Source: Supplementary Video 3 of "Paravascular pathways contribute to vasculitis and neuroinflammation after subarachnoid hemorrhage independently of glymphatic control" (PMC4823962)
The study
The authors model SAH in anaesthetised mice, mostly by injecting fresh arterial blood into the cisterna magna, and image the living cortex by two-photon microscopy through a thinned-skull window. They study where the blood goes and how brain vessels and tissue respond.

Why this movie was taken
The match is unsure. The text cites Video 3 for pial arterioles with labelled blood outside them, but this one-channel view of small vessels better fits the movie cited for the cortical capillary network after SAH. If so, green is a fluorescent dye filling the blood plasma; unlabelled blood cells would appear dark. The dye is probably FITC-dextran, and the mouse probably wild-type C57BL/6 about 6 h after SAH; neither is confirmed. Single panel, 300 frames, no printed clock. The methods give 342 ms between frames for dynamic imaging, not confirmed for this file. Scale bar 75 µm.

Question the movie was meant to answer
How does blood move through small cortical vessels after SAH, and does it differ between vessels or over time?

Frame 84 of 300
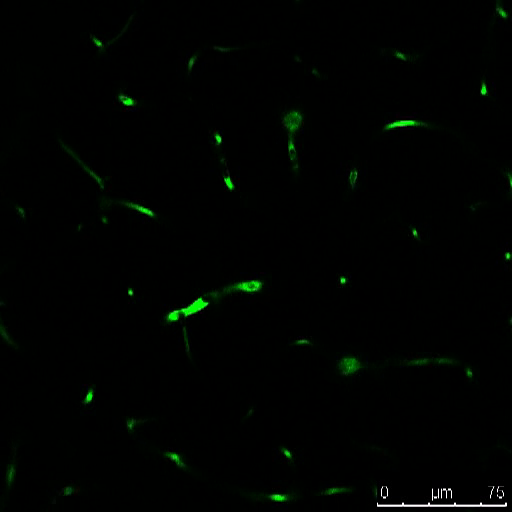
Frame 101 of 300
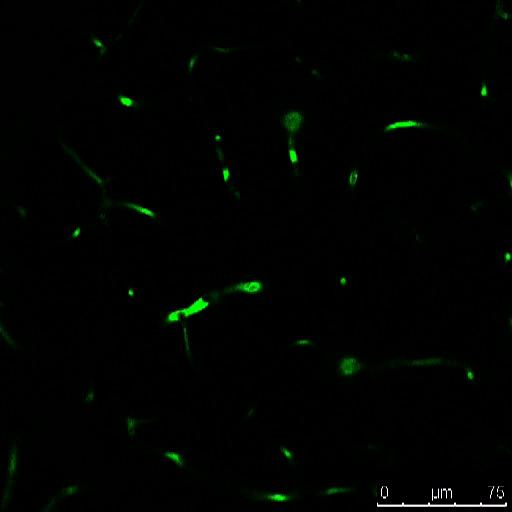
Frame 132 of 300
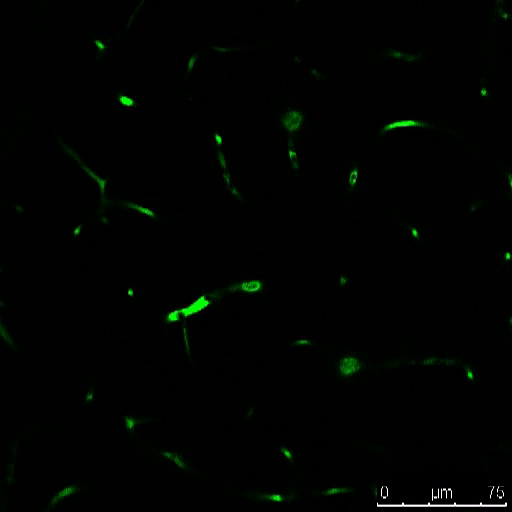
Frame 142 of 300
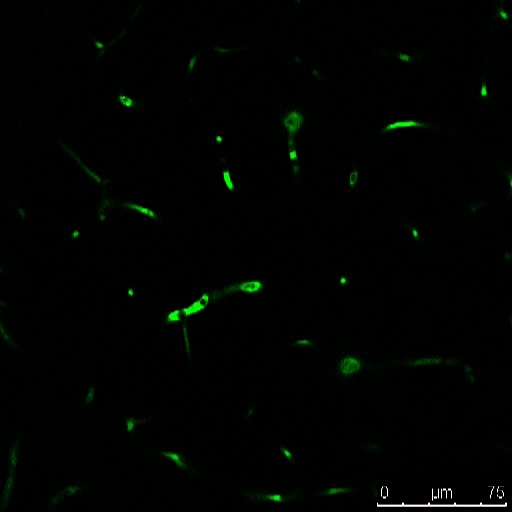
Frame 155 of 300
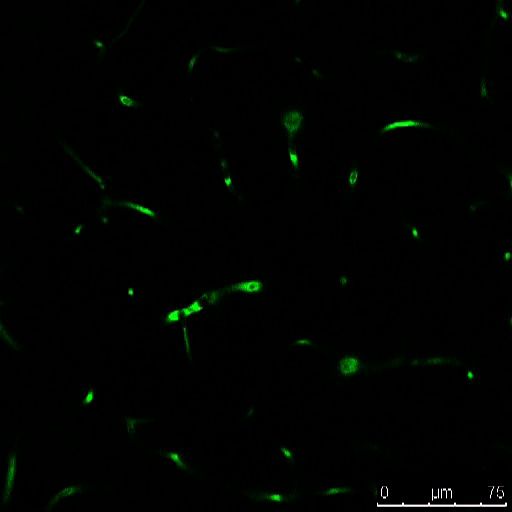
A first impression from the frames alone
Capillary arrest lasting about 83 s ends spontaneously while neighbours flow. Seen: the same plasma packet stays parked from 56 to 298, with one edge creeping about 4 µm at first, and a cell-sized gap crosses it at 300. The segment below the round vessel keeps rearranging, so general loss of flow or focus does not explain this. Established: capillary stalls occur in healthy cortex, but most lasted under 8 s in one study cited in the notes (PMC10495839). Inference: the obstruction is reversible, such as a deformable cell or a local pressure change, and not a permanent clot. SAH cannot be assigned as the cause without a control.

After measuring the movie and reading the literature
Brain capillaries stop, coast to rest and restart
In one film from a study of bleeding around the mouse brain, blood in one tiny vessel coasted to a halt for most of the movie and began to move again only in the last two frames, and at least four other vessels in the same view also stood still for a while; why they stopped is not shown.

What cannot be tested comes first. There is no sham or pre-haemorrhage film, no cell label and no clock, so neither SAH nor a cell type can be named as the cause. Everything here is one field in one mouse.

The observation holds. The arched capillary shows cell gaps in 69% of frames 1-55, then none in its core from 56 to 299, a run of 244 frames against a longest earlier run of 7. Five of five neighbours keep moving, and drift, bleaching and repeated frames do not explain it. It coasts to rest: the cell edge creeps 4.2 µm with a time constant of 14 frames. This excludes fast cell-free flow for about frames 56-100; later stasis is inferred. Restart rests on two frames. 'About 83 s' depends on 342 ms per frame; at the 647.5 ms of the authors' clocked movies it is 157 s.

The arch is not alone. Of 25 scorable segments, 10 have a quiet run of 25 frames or more. After joining pieces of the same vessel and discarding two noisy ones, five apparent vessels pause, and four move again in view. This supports the reader's inference that the block is reversible, while making the arch less special.

The cause is less certain than I first wrote. The vessel appears to lead to (473,206), which darkens 9-12 frames before the arch stops, and the stretch between lights up at restart. That suggests a body lodged upstream. Against it: another site darkens for 27 frames while the rest of its apparent vessel flows; the two creeping edges do not move together frame by frame; and the dark site clears about 90 frames before restart. A far capillary also pauses from about frame 43, which leaves room for a wider pressure disturbance. I lower the lodged body to 0.5.

The paper prints this field in Supplementary Figure 4 as capillary microthrombi, arrowing another vessel, with an inset over the arch. Figures 1-3 and Supplementary Figures 1-4 show no stall or restart; Figures 4-7 were not opened.

The nearest paper opened, PMC11537984, filmed stall onset and end at 2 Hz with labelled leukocytes. Leukocyte plugging after SAH is reported as infrequent, and minutes-long stalls are cited elsewhere. What remains is a clear example of a known event.

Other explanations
(1) Fast cell-free plasma flow: ruled out for about 56-100 by the slow lumen-filling edge; untested for 100-298, where no edge lies in the core. 0.05.
(2) Focus shift, drift, bleaching, frozen file: 5 of 5 neighbours keep moving, drift at most 0.6 px, no repeats. Slow dimming at the right suggests a small focus change but does not remove gaps. 0.02.
(3) Pressure balance at an unseen branch or a network-wide disturbance, without a plug: gives coasting and sudden restart; favoured by the (76,232) pause at about frame 43 and by adverse points a-c. Against a global event: most segments do not stop. 0.3.
(4) Downstream plug beyond the left, out-of-focus exit: 0.13.
(5) Stable microthrombus: does not fit the 4 of 5 paused vessels that move again in view; a loose clump would count as a lodged body.
(6) Pericyte narrowing: cannot be told from cell filling with one plasma dye; may act with a lodged cell.

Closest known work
Nearest: PMC11537984 (opened): onset and offset of capillary stalls filmed at 2 Hz in one plane in Alzheimer-model mice with labelled cells; transient and prolonged blocks; neutrophils stall 5.4 times longer than monocytes. Same event; differs in disease and in having labels.
PMC8395146 (opened): SAH mice at 3 h; sticking leukocytes in venules and capillaries up five-fold but few, about six per region; perfusion loss put down to arteriolar spasm. Same disease; no stop-and-restart course in the passages read.
PMC10495839 (opened): healthy and stroke cortex, most stalls under 8 s, incidence 13% (4-8 months) and 27.5% (14 months).
PMC12340613 (opened): cites stalls lasting minutes and recurring, with oxygen recovery.
PMC13681361 (opened): review naming transient stalls that resume spontaneously.
PMC12081204 (opened): red-cell velocity after SAH; keyword search found nothing on stalls.
PMC8962364 (opened) and PMC8754422 (opened): stalls and leukocytes, no useful durations in the passages read.
Left as new: only the example itself, a frame-by-frame stop, coast and late restart in a field published as showing microthrombi after SAH.

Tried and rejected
Duplicate frames, drift and bleaching (insufficient). Loss of motion in neighbours (absent in 5 of 5). A crop placed too low. A first quiet-run detector whose threshold missed the arch, replaced by one scaled to each segment. At the looser threshold more segments are flagged, including noisy ones such as (414,233), six times, so only the strict list checked by trace is used. Edge-to-edge correlation as proof of one column: rejected, frame-by-frame r=-0.09. Darkening as a specific sign of a plug: weakened, 1 of 2 dark sites had no stop. Frame 287 as a gap: rejected. Dark gap-centre track in the second capillary: first point unreliable, edge track used.

